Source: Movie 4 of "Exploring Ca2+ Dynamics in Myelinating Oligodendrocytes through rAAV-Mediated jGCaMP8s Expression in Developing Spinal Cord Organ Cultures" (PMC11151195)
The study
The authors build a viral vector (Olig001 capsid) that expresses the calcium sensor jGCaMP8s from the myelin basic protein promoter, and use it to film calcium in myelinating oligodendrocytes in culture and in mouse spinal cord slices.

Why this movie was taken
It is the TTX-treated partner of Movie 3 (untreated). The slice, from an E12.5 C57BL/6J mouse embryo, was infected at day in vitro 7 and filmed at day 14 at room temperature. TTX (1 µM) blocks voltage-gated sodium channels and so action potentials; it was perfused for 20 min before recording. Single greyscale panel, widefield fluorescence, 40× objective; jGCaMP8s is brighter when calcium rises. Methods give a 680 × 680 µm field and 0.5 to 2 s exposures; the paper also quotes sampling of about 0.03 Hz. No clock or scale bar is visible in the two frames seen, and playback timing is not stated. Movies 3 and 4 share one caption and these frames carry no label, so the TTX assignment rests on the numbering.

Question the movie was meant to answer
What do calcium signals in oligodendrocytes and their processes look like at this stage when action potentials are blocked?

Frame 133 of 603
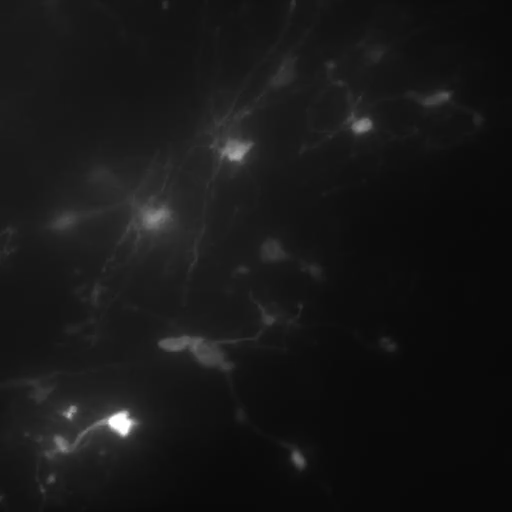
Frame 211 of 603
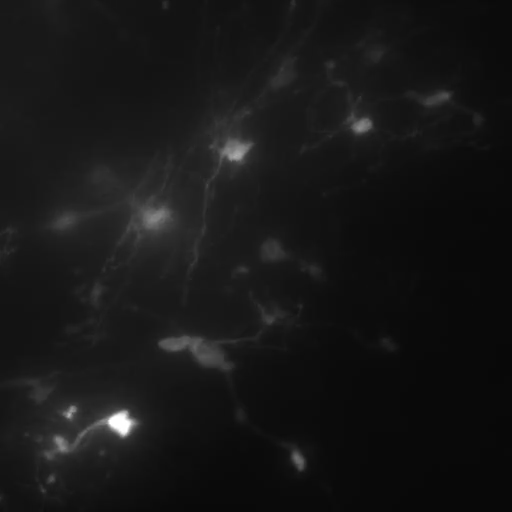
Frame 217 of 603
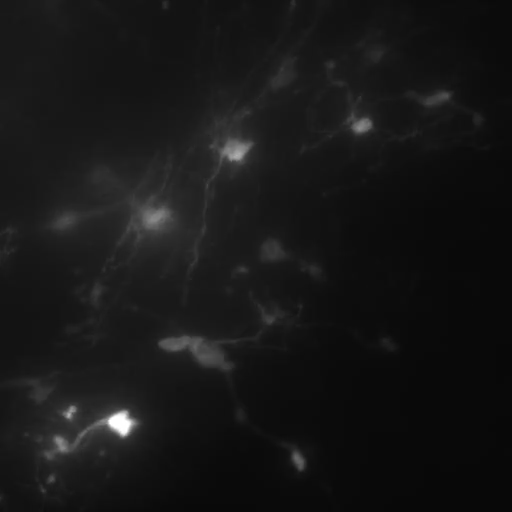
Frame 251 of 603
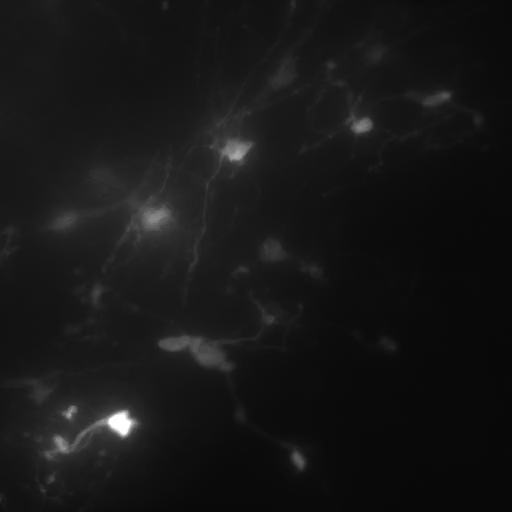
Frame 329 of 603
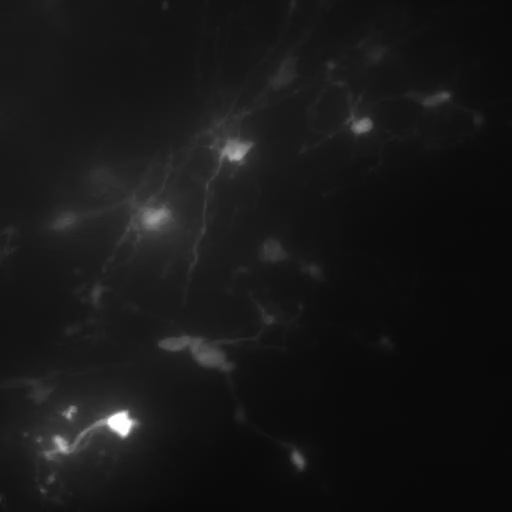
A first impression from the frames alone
One swelling repeatedly and stepwise raises its signal while the cell bodies it seems to belong to do not follow. Seen: the swelling steps up near frame 95, steps up again near 380-395, peaks near 475, falls by about a fifth by 529 and rises again by 545. It keeps nearly the same size, and the thin strand and bulge joining it to the pair do not light up with it. Known: small compartments can raise calcium through their own channels or stores. Inference: it may be a process ending or terminal that loads calcium in a ratchet-like way, each rise starting from a higher baseline, presumably without axonal spikes. It could also be a separate small cell lying at the end of the strand. Stepwise gain with incomplete recovery is unlike a brief transient and is not predicted by the background.

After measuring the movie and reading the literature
Small swelling's calcium doubles while neighbours stay flat
In one spinal cord slice filmed with nerve impulses reportedly blocked, one small oval body on an oligodendrocyte-like strand roughly doubled its calcium-sensor brightness over several minutes, with slow waves on top, while the two cell bodies further along the strand did not follow.

What cannot be tested comes first. One swelling in one slice was followed; there is no calcium-insensitive label, washout, blocker or continuity marker. Cause, mechanism, identity and any effect of TTX remain open.

The brightening itself is real. The oval body rises from about 30 to 66.6 grey levels above background by frame 557. The gain is equal in small and large discs, the shape barely changes, the field hardly moves, and the object is not saturated. The linked bodies behave differently: one has a modest hump near frame 340 and declines, the other fades.

Four parts of the first description fail or need trimming. The staircase is largely video compression: in over a third of frame pairs the swelling does not change at all, though refresh frames confirm its level within about 1%. The near end of the strand does brighten with it, beyond mirror-point blur at one of the tested points. The two early rises fell back to the same level; only from about frame 350-380 is there a lasting shift, with three waves on it, so no ratchet is shown. And it is not the end of the process: a thin thread continues beyond it in both Movies 3 and 4. Being nearly as large as a neighbouring cell body, it may well be a small cell, in which case the pair's failure to follow is unsurprising.

Movie 3 is the same field before the drug. There the swelling fell by about 14% with one small bump. After scaling by seven reference structures, its Movie 4 peak is about twice its earlier level. This speaks against mere recovery, but one object cannot separate drug, elapsed time and light exposure. Slow rises of about two-fold or more occur in other objects in 4 of 5 other movies, Movie 8 less surely, so the behaviour is neither unique to this body nor tied to TTX.

The source paper already reports waves persisting under TTX and invokes intrinsic mechanisms. Neuron-free cultures show local transients that need external calcium and stores. Figure 3H shows the swelling but follows other structures; the plotted TTX averages stop well below its size and duration as read by eye. F0 definitions differ and the single-event plot has unreadable axes here, so exclusion is not proven.

I rate it a strong individual example of a known kind. Raw frames, a second label and a longer recording with washout would settle identity and injury.

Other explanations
1. Ratchet-like loading of a process ending of the pair. For: late troughs 36.6, 48.8, 51.2 climb. Against: the 2 early rises fell back to 34; plateaus are a codec product; it is not the end of the thread; continuity unproven. About 7%.
2. Early injury, light damage or a dying compartment. For: slow rise late in a long session, absent in Movie 3. Against: reversible waves, no size or shape change. Not excluded; about 12%.
3. TTX itself causing the rise. For: absent before, present after (1 object). Against: similar or larger rises in Movies 5, 7 and 8, which by numbering are not TTX-treated; the paper reports smaller, not larger, events under TTX. About 8%.
4. Focus, drift, lamp or display scaling. Against: checks. About 3%.
5. Compression artefact. Explains the stepped look, not the doubling. About 1% for the rise.
6. Mere recovery from bleaching. Against: final level about twice its pre-TTX level after scaling (scale factors of the 7 references spread from 0.41 to 0.64). About 3%.

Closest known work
PMC11151195 (source, opened): nearest. Same field and sensor; reports calcium waves in processes persisting under TTX. Left as new: only this one body's minutes-long step-up.
PMC7438061 (opened, parts): neuron-free rat oligodendrocyte cultures show spontaneous transients confined to process regions, without somatic transients, nearly abolished without external calcium and reduced by store and store-operated-entry blockers; bipolar cells show almost none. Same: local, neuron-independent. Differs: counted in 2 min windows, culture, no sustained shift in the passages read; its bipolar-cell result speaks somewhat against a bipolar precursor here.
PMC10767123 (opened, passages): summarises local sheath transients and the debate over neuronal dependence; no such swelling in passages read.
PMC9007940 (abstract only): evoked oscillatory and sustained store-operated signals in human progenitors.
PMC10709653 (abstract only): calcium microdomains in progenitor processes in vivo.
PMC5116090 (word search of full text for calcium, no match): early myelin damage.

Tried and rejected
Focus change, drift, saturation and background, codec refresh, blur as sole cause of strand brightening (rejected at 279,443, not at 285,447), synchrony with the lower-left cluster (correlation of smoothed changes -0.16). Gaussian widths for the paired bodies not usable because they overlap. The ratio map over all movies was dominated by background handling and discarded; Movie 8 scan ratios replaced by the aperture test, and its second object (313,403) rejected because its gain falls from 2.7 to 1.5 with radius. My earlier figure of 160 s spacing was narrowed to 115-165 s. Searches for zebrafish and slice sheath-calcium papers did not return them, so they are not relied on.

